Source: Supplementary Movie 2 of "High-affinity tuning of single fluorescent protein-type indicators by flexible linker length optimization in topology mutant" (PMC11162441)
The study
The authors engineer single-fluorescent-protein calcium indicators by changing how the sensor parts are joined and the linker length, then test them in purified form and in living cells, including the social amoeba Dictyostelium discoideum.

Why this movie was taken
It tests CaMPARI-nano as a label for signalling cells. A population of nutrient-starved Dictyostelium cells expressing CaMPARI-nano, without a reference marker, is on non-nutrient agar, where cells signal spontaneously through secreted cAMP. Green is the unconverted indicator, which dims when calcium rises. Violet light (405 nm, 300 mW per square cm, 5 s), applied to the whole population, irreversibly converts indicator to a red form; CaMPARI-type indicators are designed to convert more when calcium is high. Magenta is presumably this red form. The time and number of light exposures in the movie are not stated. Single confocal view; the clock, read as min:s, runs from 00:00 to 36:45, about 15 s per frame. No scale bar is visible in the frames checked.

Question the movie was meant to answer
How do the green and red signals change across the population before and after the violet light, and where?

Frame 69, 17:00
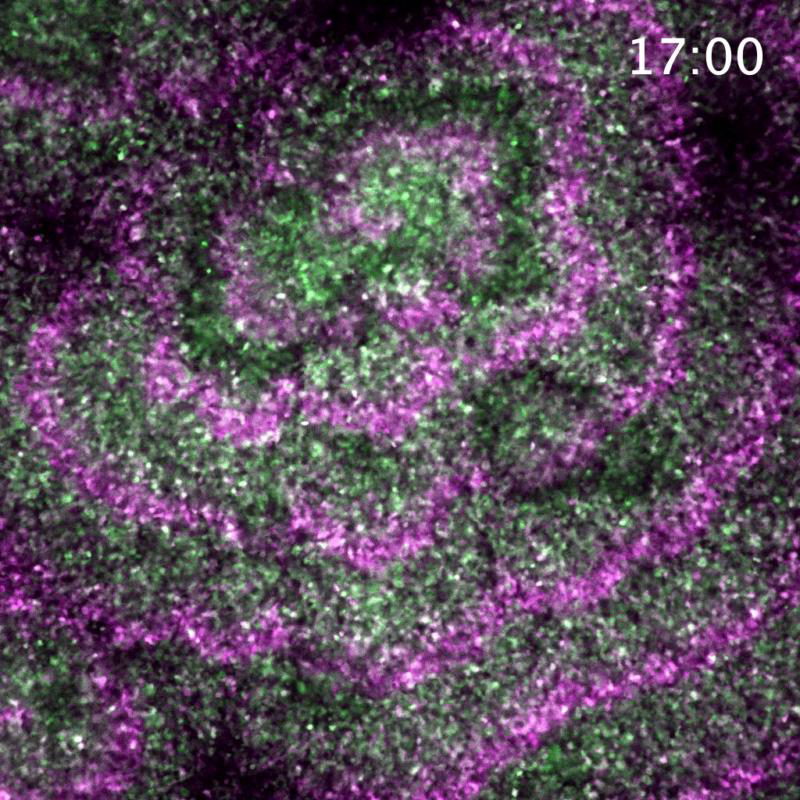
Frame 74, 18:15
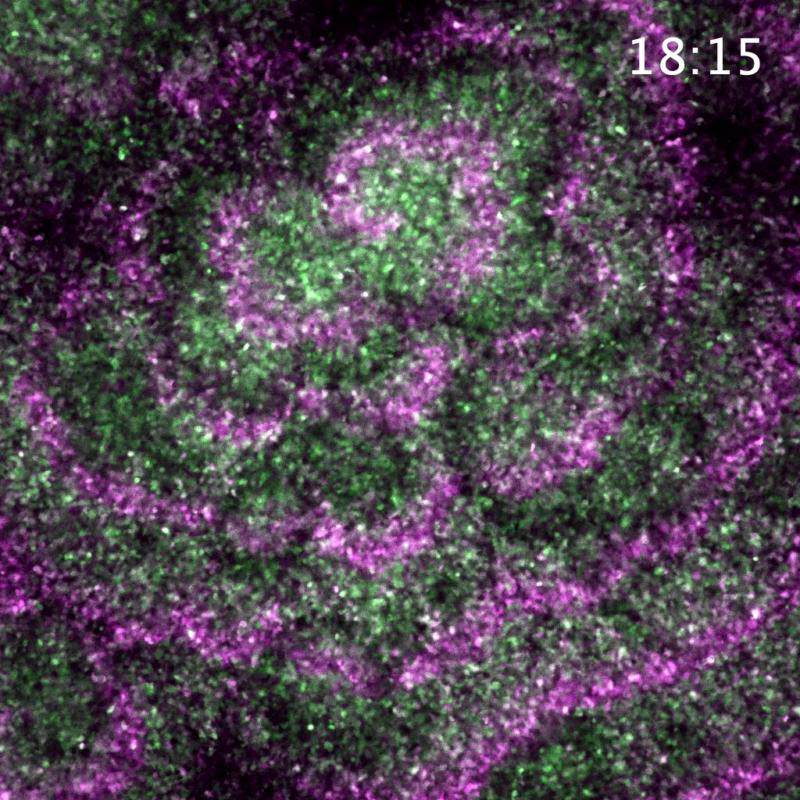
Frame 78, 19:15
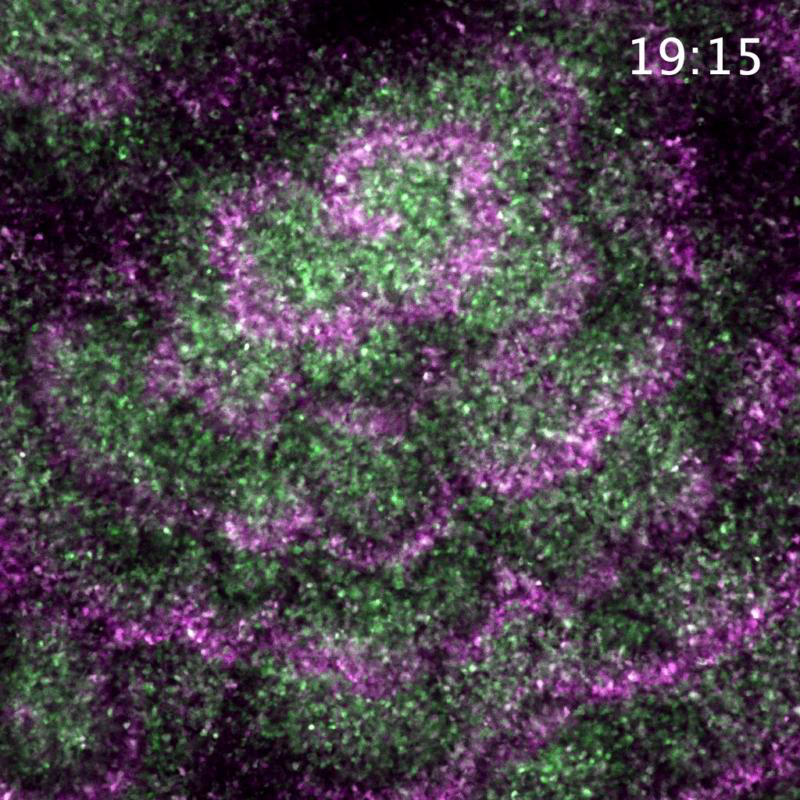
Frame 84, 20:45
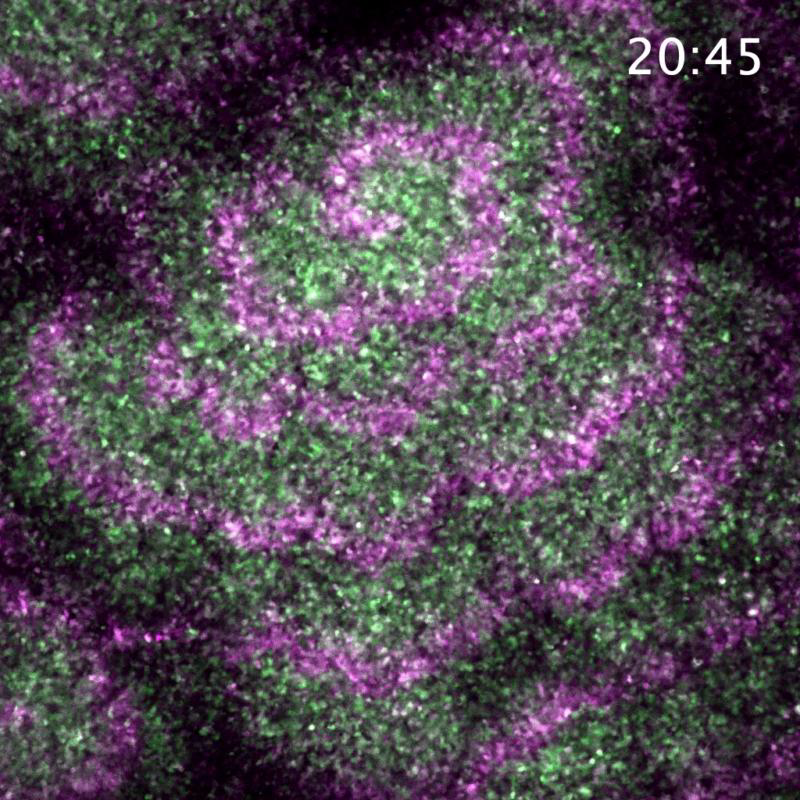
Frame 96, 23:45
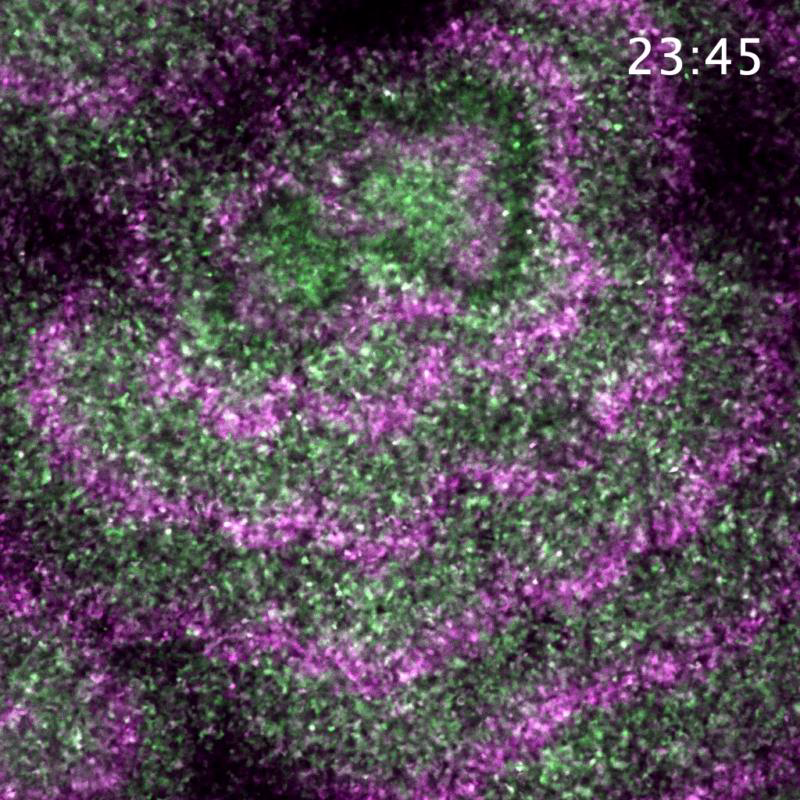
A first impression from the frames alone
The erased spiral's core becomes the fastest repeating pacemaker. Seen: after the pause, the first dimming that spreads comes from the area the spiral had turned around. That area repeats every 7 to 8 minutes, while several outer origins repeat every 8 to 9. Established: a spiral centre needs no special cells, so nothing requires it to become a pacemaker once rotation stops. Inference: repeated pulsing may have left these cells more excitable, for example by advancing expression of cAMP-relay genes. Alternatives are higher density at the core, or the phase its cells were in when lit.

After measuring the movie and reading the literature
Erased spiral's old centre fires early again
In one movie, after violet light a rotating signalling wave in a sheet of social amoebae was gone, and when signalling restarted about five minutes later from several spots, one beside the old centre was first or tied for first, but it moved and was the fastest repeater for only one of two measured intervals.

This is one erased spiral in one movie, and the reader's strongest phrase, 'fastest repeating pacemaker', holds in 1 of 2 measured intervals.

Starved Dictyostelium cells carry a calcium wave that turns every 4.4 min around a point near (385,200) px. Violet light at 9:00-9:45 changes the indicator everywhere. No spreading dimming is detectable until about 14:15, and rotation does not return in 15 of 15 sampled frames. That the light caused this is inferred; there is no unlit control.

Signalling restarts as expanding rings from five early foci. By a fixed threshold the core and a lobe 150 px from the old tip start together (f58.8 and f58.7). By half-trough timing the core leads by about one frame in both colours. The core focus lies 52 px beside the old tip, and the tip itself fires later. In wave 2 the core leads clearly (f86.5 against 90.2 and 92.3), after the shortest interval, 6.9 min against 7.8-9.3. In wave 3 its interval is 8.3 min, while the right focus takes 7.5 and another 7.9. The core's origin also splits and moves.

Why there? Brightness predicts early firing across the field (Spearman -0.51), which would suit density-dependent centres as modelled in PMC6408547. But brightness is not shown to be density, and my spot count could not measure it. Brightness is not enough either: only 2 of 5 foci are very bright, and two patches at the 96th-98th percentile away from the core had no onset nearby before f68. Distance from the old tip keeps an effect after brightness (0.44). A memory left by the spiral is therefore open. Against it, the left lobe ties, the focus moves, the interval lead fades, and most of the field shared a period near the spiral's, so pulse number alone would not mark the core. Phase at the light is weak: conversion colour at the foci ranges from the 1st to the 68th percentile. Drift and saturation are negligible.

The paper's Fig. 3c plots the pause and three later waves with two early points, but Results and Discussion use it only for labelling. Supplementary Fig. 10 shows stills and cannot test this. Neither other movie contains the light step.

Verdict: a focus beside the old core was first or joint first, then led one more wave. That is seen. Its cause is untested. A new case of a known kind, from one spiral.

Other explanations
1. History: the spiral left core cells more excitable. About 25%. FOR: early firing, shortest first interval, distance effect after brightness (+0.44; raw +0.57 exceeds all of 1000 shifts), and bright patches elsewhere that fired late. AGAINST: left lobe, 150 px away, ties by one measure; focus is 52 px off the tip and moves; interval lead lost in cycle 2; most of the field shared a period near 4.4 min (5-95% 3.9-5.8), so pulse number alone would not mark the core. The distance-interval correlation (+0.82) is not independent, because outer cells are captured by core waves.
2. Phase when lit. About 10%. FOR: less converted pixels fire slightly earlier (+0.30; +0.19 after brightness and distance); the core focus is at the 1st percentile of conversion. AGAINST: left 62nd, right 21st, low 61st, mid 68th, so 5 foci share no phase; the core also leads wave 2.
3. Measurement artefact or remnant rotation. About 5%. AGAINST: negligible drift and saturation, both colours agree, no singularity, intervals of 7-8 min not 4.4.

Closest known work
Nearest opened: PMC6408547 (passages), a model in which target centres arise in denser areas with density-dependent frequency. Same: several target centres with different periods. Differs: simulation, no erased spiral. Left as new: one example in which a focus beside an erased spiral's core is first or tied first.
PMC10027319 (opened, passages): imaging and optogenetics of Dictyostelium spirals; argues against single pacemaker cells but allows dense clusters to act as one. Differs: the passages read do not erase a spiral and map the restart.
PMC4643012 (opened, passages): cell variability places targets and spirals; in its cited model spiral tips favour sites free of pacemakers, opposite to this finding.
PMC2699541 (abstract opening only): predicts spiral positions from cell properties.
Lead from memory, not tested: Lee, Goldstein and Cox 2001 on resetting Dictyostelium wave forms with uniform cAMP; a title search did not find it. It may hold the same result.

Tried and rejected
First onset map contaminated by a debris-like spot; masked and recomputed. One script failed on syntax. Spot counting as a density measure was nearly uniform and not used. Hilbert phase at the light is unreliable at the window's end; the red/green conversion ratio was used instead. Brightness alone as explanation: weakened by late bright patches and only moderately bright foci. Shift test assumes maps may be moved freely, and both maps peak centrally, so its significance is optimistic. Movies 1 and 3: sample frames only.

